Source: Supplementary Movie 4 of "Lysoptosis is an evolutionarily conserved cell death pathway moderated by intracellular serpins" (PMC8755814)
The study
The authors ask what intracellular serpins (protease inhibitors found inside cells) do in cells under stress. They compare cells with and without mouse Serpinb3a, an inhibitor of lysosomal cysteine proteases, and follow the lysosomes and the plasma membrane.

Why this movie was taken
It is one of four live confocal movies crossing genotype (wild-type or Serpinb3a knockout) with medium (100% DPBS, or hypotonic 25% DPBS). This one shows knockout (mSerpinb3a-/-) fetal intestinal epithelial cells, grown as explant cultures from mouse embryos, in 25% DPBS. Red is 10 kDa TMR-labelled dextran, loaded for 18 h and then chased for at least 4 h so that it marks endolysosomes. Green is Sytox Green, a dye that enters only cells with a permeable plasma membrane and stains their nuclei. There is a single merged view. Z series were taken every 2 min for 1 h (31 frames). No clock or scale bar is visible in the frames checked.

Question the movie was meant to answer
What happens to the lysosomal label and to plasma membrane permeability in these cells during hypotonic exposure, and how do the two relate in time within each cell?

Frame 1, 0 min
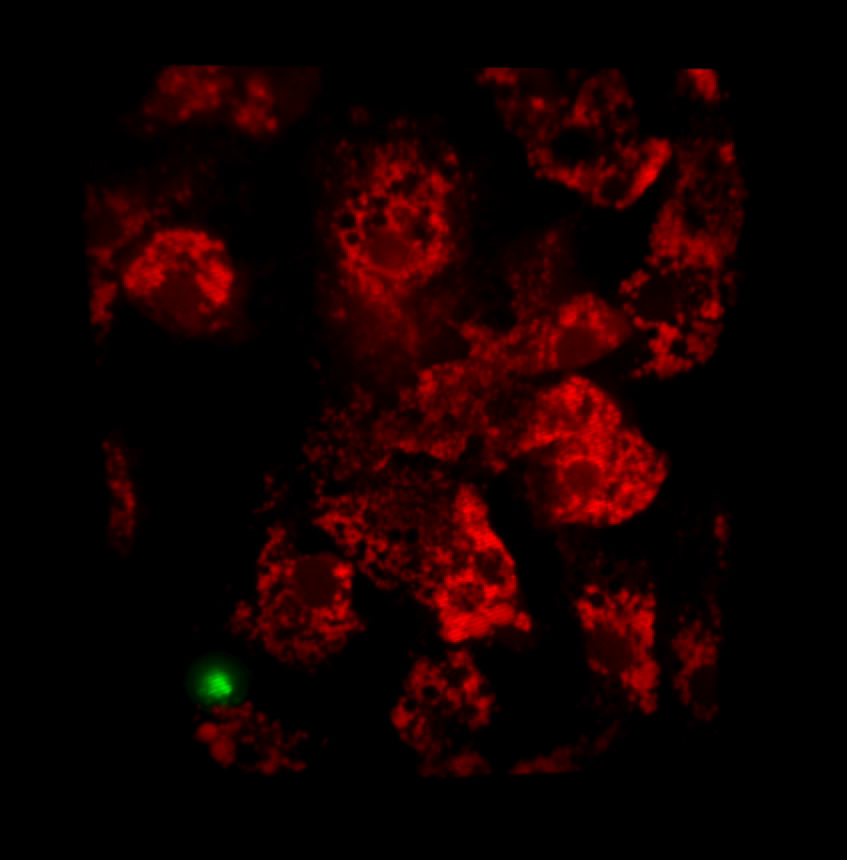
These fetal intestinal epithelial cells carry an unusually large endolysosomal system, which suits a fetal gut epithelium that takes up and digests luminal macromolecules. Endocytosed dextran has been chased into these acidic, cathepsin-rich compartments, and an intact lysosomal membrane holds both dextran and proteases inside. If that membrane fails, 10 kDa dextran can spread through the cytosol and is small enough to enter the nucleus through its pores. Serpinb3a normally inhibits escaped cysteine cathepsins, and these cells lack it. Hypotonic medium drives water in, swelling the cells and perhaps their lysosomes, so the test is whether dextran release precedes Sytox Green entry in each cell.

At the start, most cells retain dextran in crowded puncta and larger bodies around the nucleus, and they exclude Sytox, so their plasma membranes are still sealed. Several nuclei nevertheless show a faint, even dextran signal while others stay dark. That could mean some lysosomes have already leaked, though light from puncta above and below could contribute. Dark round vacuoles in one upper cell probably are unlabelled compartments; swelling cannot be judged from one frame. A single Sytox-positive nucleus, with little dextran around it, marks a cell permeabilised before filming began.

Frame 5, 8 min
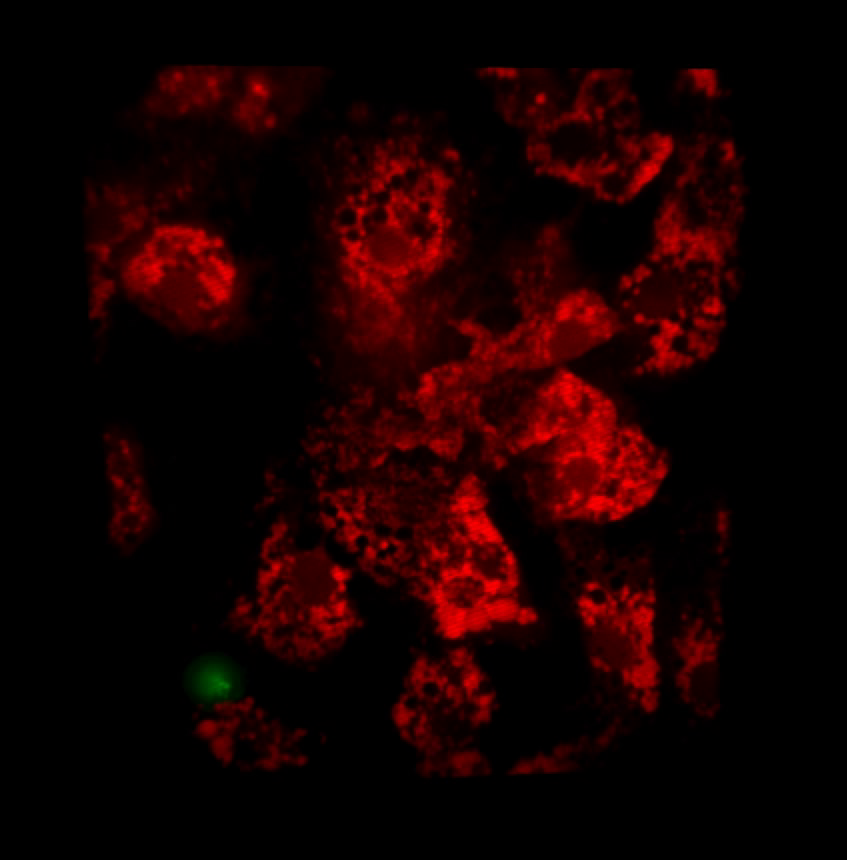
The knockout cells start to change within minutes of hypotonic exposure, while their plasma membranes stay sealed. Faint, even dextran signal rises in most nuclei by 8 min: it more than doubles in the large right-hand cell and grows by about a quarter to a third in the rounded upper left, lower left and tall lower right cells, against about 13% for dextran over the whole field. Slow lysosomal leakage would do this, since 10 kDa dextran can cross nuclear pores, but cells that thicken as they swell could also add light from puncta above and below. Most dextran remains in puncta, so no cell has lost its lysosomes outright.

A few dark, dextran-free vacuoles in the flattened central and upper cells become rounder and sharper from about 2 to 4 min, perhaps as endosomes take up water. Others blur and their summed area grows only slightly, so a focus shift is also possible. A cell at the far left edge shows a wider profile, consistent with swelling.

No additional nucleus takes up Sytox. The nucleus that was already positive loses about half its signal and its bright core, perhaps as the dead cell's chromatin loosens or degrades, although bleaching or defocus could do the same.

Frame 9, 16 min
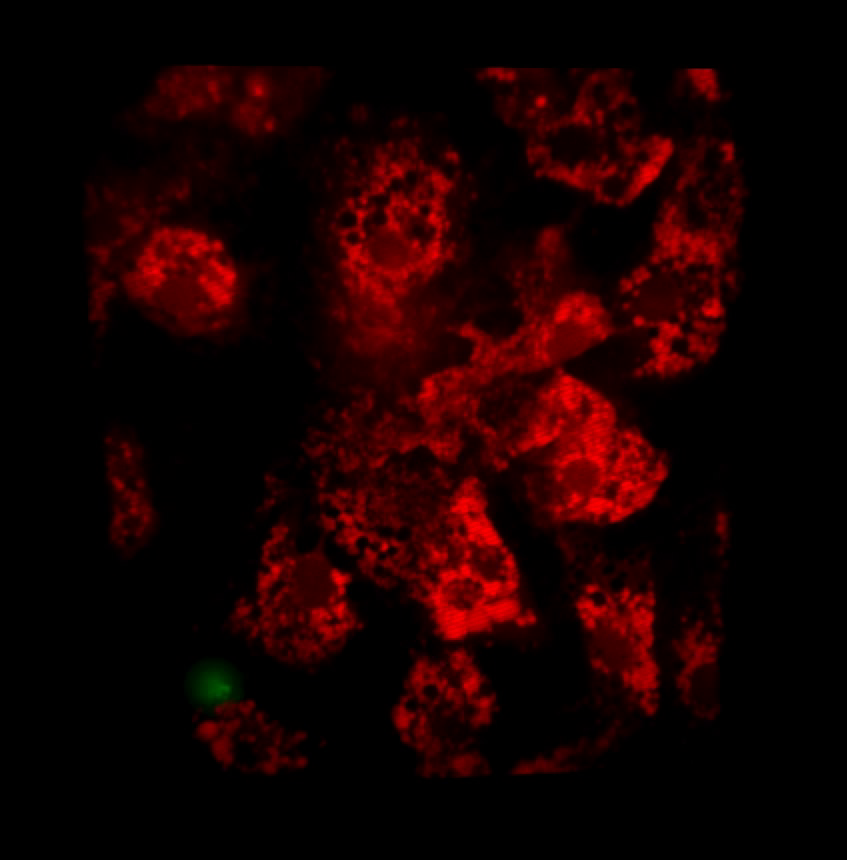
Most knockout cells appear to be holding steady. The vacuoles in the upper and flattened central cells persist without further growth, and cell outlines barely change, so any continuing water uptake is too small to see in this plane. In other vertebrate cells, hypotonic swelling opens volume-regulated channels that release chloride and organic osmolytes (PMC6451053), while potassium leaves through its own channels, drawing water back out. Such compensation could be protecting these membranes, but neither volume nor ion flux is measured here.

The endolysosomes still hold most of their dextran in distinct bodies, and nuclear dextran, which rose in the first minutes, now gains little more, which argues against widespread new leakage. The cell at the left edge beside the rounded upper left cell is the exception: its puncta thin and lose about 15% of their dextran between 8 and 16 min, an early hint of release or a small shift in focus. Small cathepsin leaks remain possible elsewhere, since dextran does not report protease activity.

No further nucleus admits Sytox, and the one already stained nearly stops fading. Lacking Serpinb3a has therefore not made these cells fail visibly within 16 minutes, and the order of lysosomal and plasma membrane failure remains untested.

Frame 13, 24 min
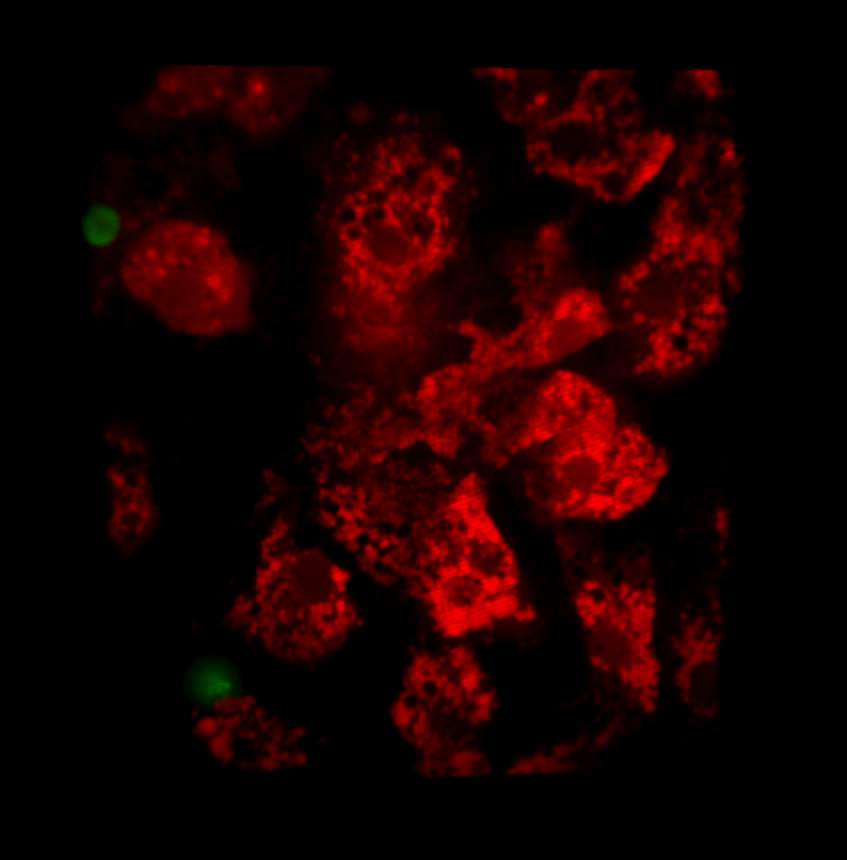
Lysosomal integrity now fails in one cell while its plasma membrane still holds. In the rounded cell at the upper left, dextran begins to lose its punctate pattern by about 20 min. By 24 min it fills the cytosol almost evenly, with only a few bodies left, the nucleus less distinct and the cell outline broader, consistent with swelling. Its nucleus still excludes Sytox, so here lysosomal release precedes plasma membrane failure. Neighbours are punctate again after the motion blur at 22 min, so this loss of puncta is real.

The cell beside it, at the left edge, has gone further. Its puncta thin gradually, and about a quarter of its dextran is gone by 20 min, before any Sytox entry. Sytox first appears faintly in its nucleus at 22 min and clearly by 24 min, when about a third of the dextran remains, partly as a smooth haze between dark vacuoles in its flattened margin. Some dextran was therefore probably cytosolic before the membrane opened, and then escaped through it.

Openings that pass 10 kDa dextran could also release cathepsins, which would act without Serpinb3a restraint, though protease activity is not shown. Most other cells keep their lysosomes intact, so failure is cell by cell, not synchronous.

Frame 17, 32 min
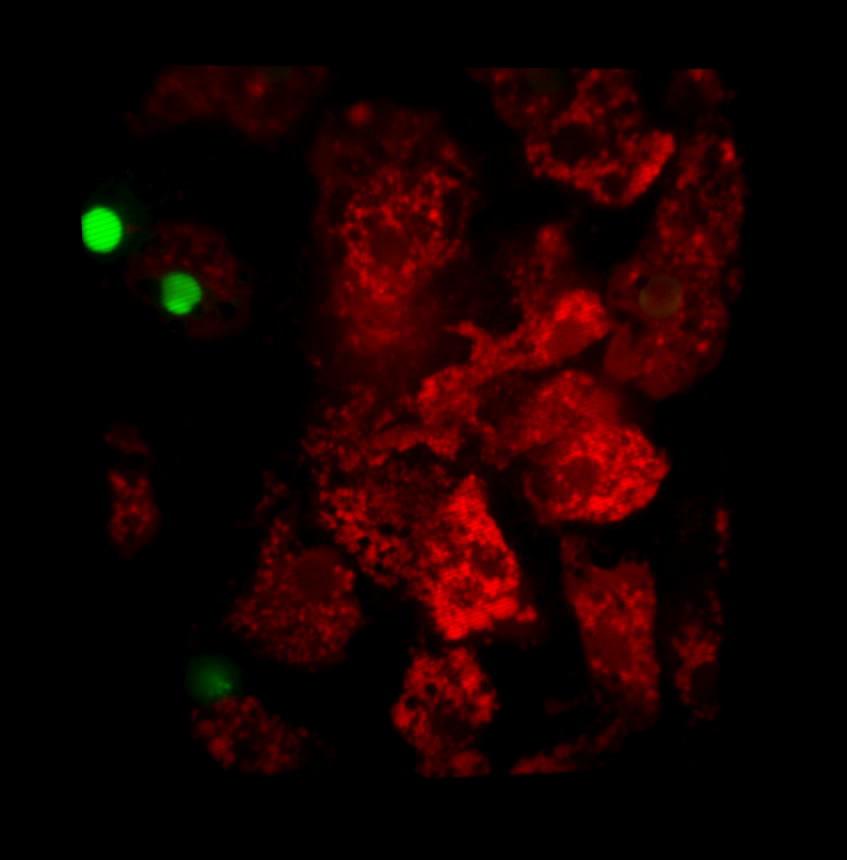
Lysosomal failure is now spreading from cell to cell, and in two more cells the plasma membrane gives way only after dextran has been released. The rounded cell at the upper left keeps most of its cytosolic dextran through 26 min; a trace of Sytox reaches its nucleus at 28 min and clear staining at 30 min. By 32 min the nucleus is bright and most dextran is gone, so the breach probably lets 10 kDa molecules out. The large cell at the right goes faster: its puncta blur into cytosolic dextran by 28 min, a smooth dextran-filled bulge forms by 30 min, and its nucleus stains faintly at 32 min.

The tall cell at the lower right and a cell near the centre right are losing their puncta to a diffuse signal, and dextran spreads around the puncta of the upper central cell; all three still exclude Sytox. The stained nuclei stay round and unfragmented, fitting lytic necrosis better than apoptosis. During these delays, escaped cathepsins unchecked by Serpinb3a may damage the cell, but continued osmotic swelling could also rupture the membrane.

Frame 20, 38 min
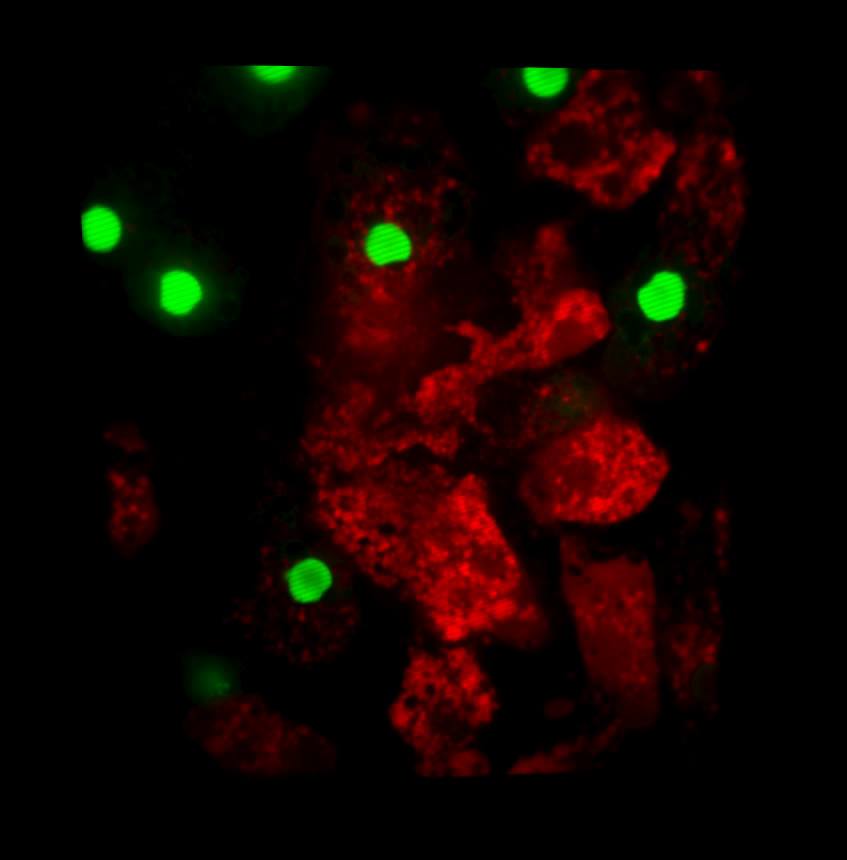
Plasma membrane failure now sweeps through many of the knockout cells. Two cells at the upper edge show a trace of Sytox at 32 min, and the upper central and lower left cells follow at 34 min; all four nuclei, plus that of the large right-hand cell, are bright by 38 min. The cell near the centre right loses most of its dextran before a broad, faint Sytox signal appears in it at 38 min.

The breach drains the soluble pool first: diffuse cytosolic dextran and the right-hand cell's dextran-filled bulge mostly disappear over about 4 min as Sytox rises, while some puncta persist. Thus not every endolysosome need rupture before the cell dies, and the diffuse signal in these cells was largely released dextran, not blur.

The tall lower right cell is now almost uniformly filled with dextran yet still excludes Sytox, and the cell at the lower left margin is becoming diffuse too. This delay again places lysosomal release before membrane failure. Unchecked cathepsins could contribute, but osmotic rupture remains possible.

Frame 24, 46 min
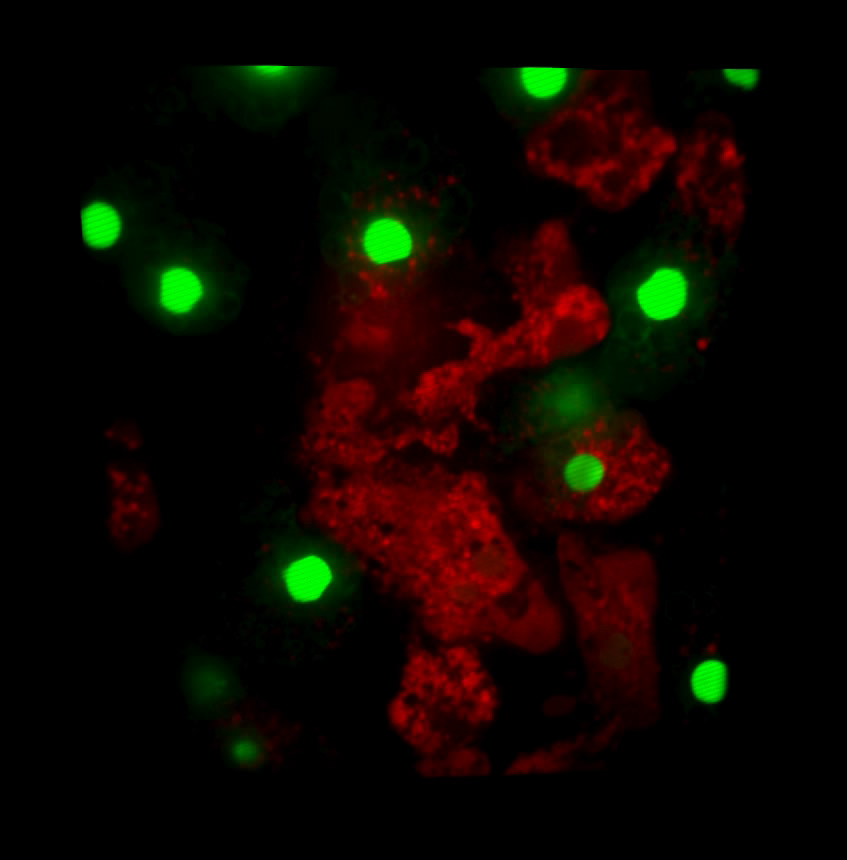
Lysosomal release continues to run ahead of plasma membrane failure, but the lag varies between knockout cells. The tall lower right cell has held diffuse dextran since at least 38 min, yet its nucleus takes up only a trace of Sytox at 46 min. Its membrane therefore stayed sealed for 8 min or more after extensive release. The rounded cell above it admits Sytox from about 42 min while many puncta persist and its diffuse dextran falls, so partial lysosomal leakage may be enough, or the membrane may fail independently. The cell at the lower right edge stains from 40 min after hardly any diffuse phase, so the order is not clear there.

In the large central cell mass, puncta merge into a diffuse signal and a smooth, dextran-filled bulge grows from its lower edge; a second bulge swells at its upper left end. Two nuclei there stain barely at 46 min. The bulges are probably blebs, where pressurised cytosol lifts membrane off a weakened cortex. Unrestrained cathepsins could weaken that cortex, but swelling alone could too.

Sytox also enters cells at the lower left margin and upper right corner. The upper right cell still excludes it, but its clumps are blurring as its nucleus gains dextran signal; the lower central cell keeps more of its puncta.

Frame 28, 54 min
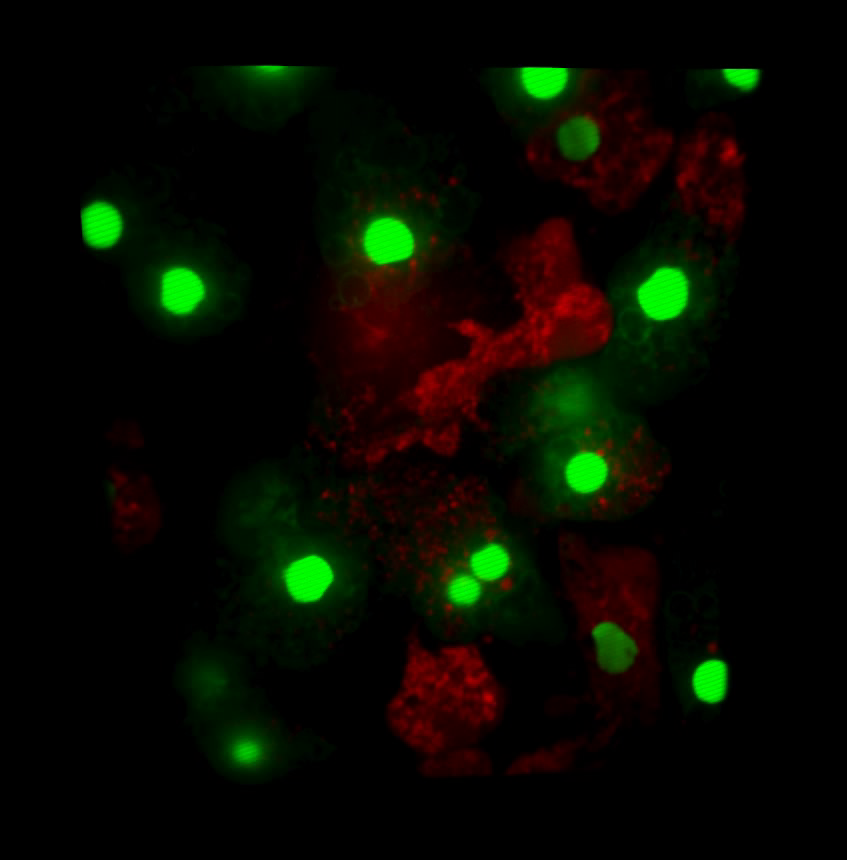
The plasma membrane of the large central mass now fails, and its two adjacent nuclei take up Sytox in step, both bright by 54 min. They probably share one cytoplasm, as in a binucleate cell, though two cells failing together is possible. Diffuse dextran drains from the cell body and both bulges together, mostly by 50-52 min, which fits blebs continuous with the cytosol; puncta remain.

The tall lower right cell leaks differently: Sytox climbs slowly from 46 min, and about 60% of the dextran it held at 46 min is still there at 54 min. Its lesions may be small or few, admitting the small dye faster than they release 10 kDa dextran.

The upper right cell admits Sytox from about 50 min, after its clumps have blurred and its nucleus has gained dextran for many minutes, so release again comes first, only more gradually. A cell at the left margin also turns partly smooth before Sytox reaches its nucleus, at the edge of view, from 52 min. A broad Sytox glow spreading beside the lower left cell is probably another dying cell out of the focal plane. The lower central cell stays largely punctate and sealed. The branched cell above the mass also excludes Sytox as its body slowly dims and its upper lobe becomes smoother, perhaps early release.

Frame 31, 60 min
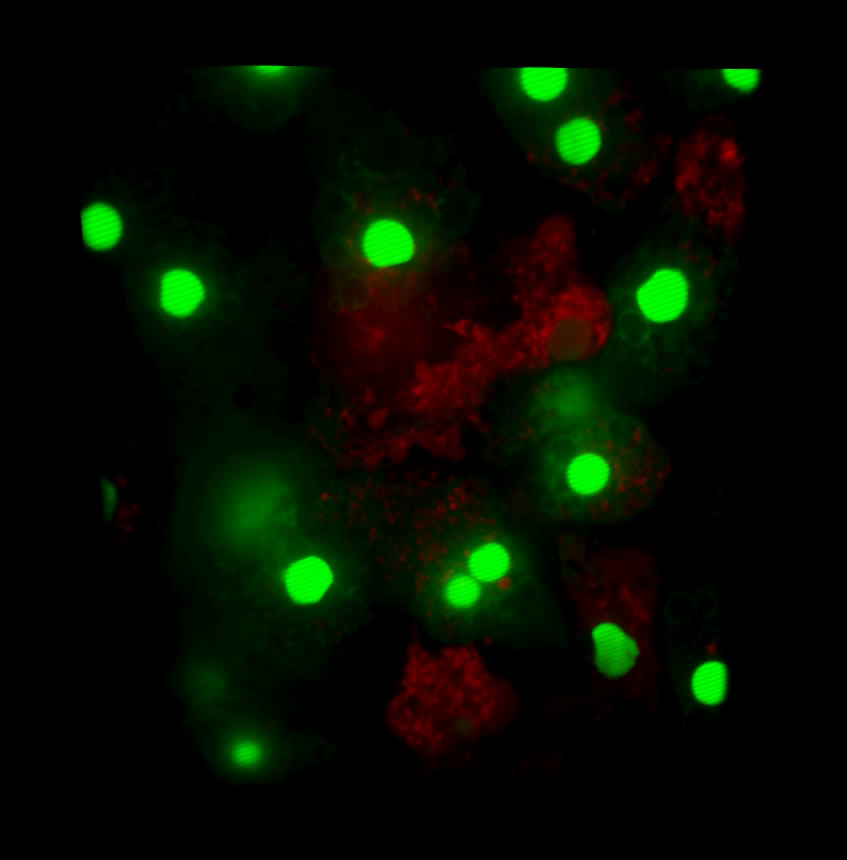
The knockout cells keep losing plasma membrane integrity to the end of the hour, and the last dextran-rich cells are starting to follow. The branched cell looks broader, as if swelling, and its nucleus stains faintly by 58-60 min. Its dextran dims without emptying, and clumps reappear in its upper lobe as the smooth signal falls, as expected if the soluble pool is draining first. The lower central cell grows a smooth, dextran-filled bleb, so some dextran is already cytosolic, and by 60 min its nucleus shows a trace of Sytox. Both breaches are probably at an early stage.

The upper right cell's nucleus becomes bright as most of its dextran drains, leaving sparse puncta. The cell at the left margin, whose nucleus lies at the edge of view, empties of diffuse dextran by 58-60 min in the same way. The tall cell's slow leak continues, with Sytox bright but some dextran retained, while the glow beside the lower left cell strengthens.

Release usually precedes permeabilisation here, and the breach then drains soluble dextran. Unrestrained cathepsins could link the two, but this movie does not test that; protease inhibition would. The cell at the upper right margin still keeps its puncta and shows no Sytox.

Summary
Fetal intestinal epithelial cells store endocytosed dextran with proteases in a large endolysosomal system, so an intact lysosomal membrane protects the cytosol. Serpinb3a normally inhibits escaped cysteine cathepsins; these cells lack it. In hypotonic medium, faint nuclear dextran signal rose within 8 min, from slow leakage or cell thickening, but most dextran stayed in puncta through 16 min, perhaps helped by volume regulation. From about 20 min, lysosomes failed cell by cell: puncta gave way to diffuse cytosolic dextran, some cells broadened, and several later formed dextran-filled bulges. Most of these cells excluded Sytox for minutes before their nuclei stained, first at 22 to 24 min, then in many cells from 30 to 38 min and in most by 60 min. As the plasma membrane opened, soluble dextran usually drained within about 4 to 6 min while some puncta remained. Nuclei mostly stayed round and unfragmented, which fits lytic necrosis. Unrestrained cathepsins may link the two failures, but osmotic rupture could contribute.

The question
The movie partly answers it. In most cells that can be followed, dextran leaves lysosomes before the plasma membrane becomes permeable, with delays from a few minutes to 10 min or more. The clearest evidence is the rounded upper-left cell (diffuse by 20 to 24 min, Sytox trace at 28 and clear at 30 min), the right-hand cell (28, then 32 min) and the tall lower-right cell (losing puncta at 28 to 32 min, trace Sytox at 46 min). Sytox then rises as soluble dextran drains (34 to 38 and 48 to 52 min). The cell at the lower-right edge shows hardly any prior release. In the companion movies no nucleus gains Sytox in isotonic medium in either genotype, and in wild-type cells in 25% DPBS three nuclei become bright and one faint within the hour, against about 18 here with two more showing traces. Several wild-type cells end with diffuse dextran but no Sytox, and nuclear dextran signal also rises in isotonic cells, so release alone need not kill within the hour. That fits Serpinb3a acting after release, but one field each cannot prove it, and protease activity is not shown. In irradiated cervical cancer cells lacking SERPINB3, removing cathepsin L gives partial protection (PMC8755728).

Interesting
1. Some puncta survive in Sytox-positive cells, as in the central mass at 60 min and in dead wild-type cells. A resistant subset of endolysosomes may exist, so partial release could suffice for death. I am confident they persist, but unsure they are intact. A pH probe and galectin-3 recruitment, which marks damaged lysosomes, would test this.

2. The tall lower-right cell takes about 10 min to lose half its dextran once Sytox enters and keeps some at 60 min, whereas others empty in a few minutes. Its lesions may be smaller, fewer or partly repaired. The difference is clear; the cause is a guess. Dextrans of several sizes added outside, with calcium removed to block repair, could separate these.

3. In dead cells, faint rings in the Sytox channel outline vacuoles, for example below the upper central nucleus at 60 min; dead wild-type cells show them too. Some vacuole membranes may outlast plasma membrane integrity, meaning rupture is selective. I am moderately sure of the rings, though not of their identity, since dye binding or stray signal could contribute. Rab5, Rab7 and LAMP1 labelling with a membrane dye would identify them.

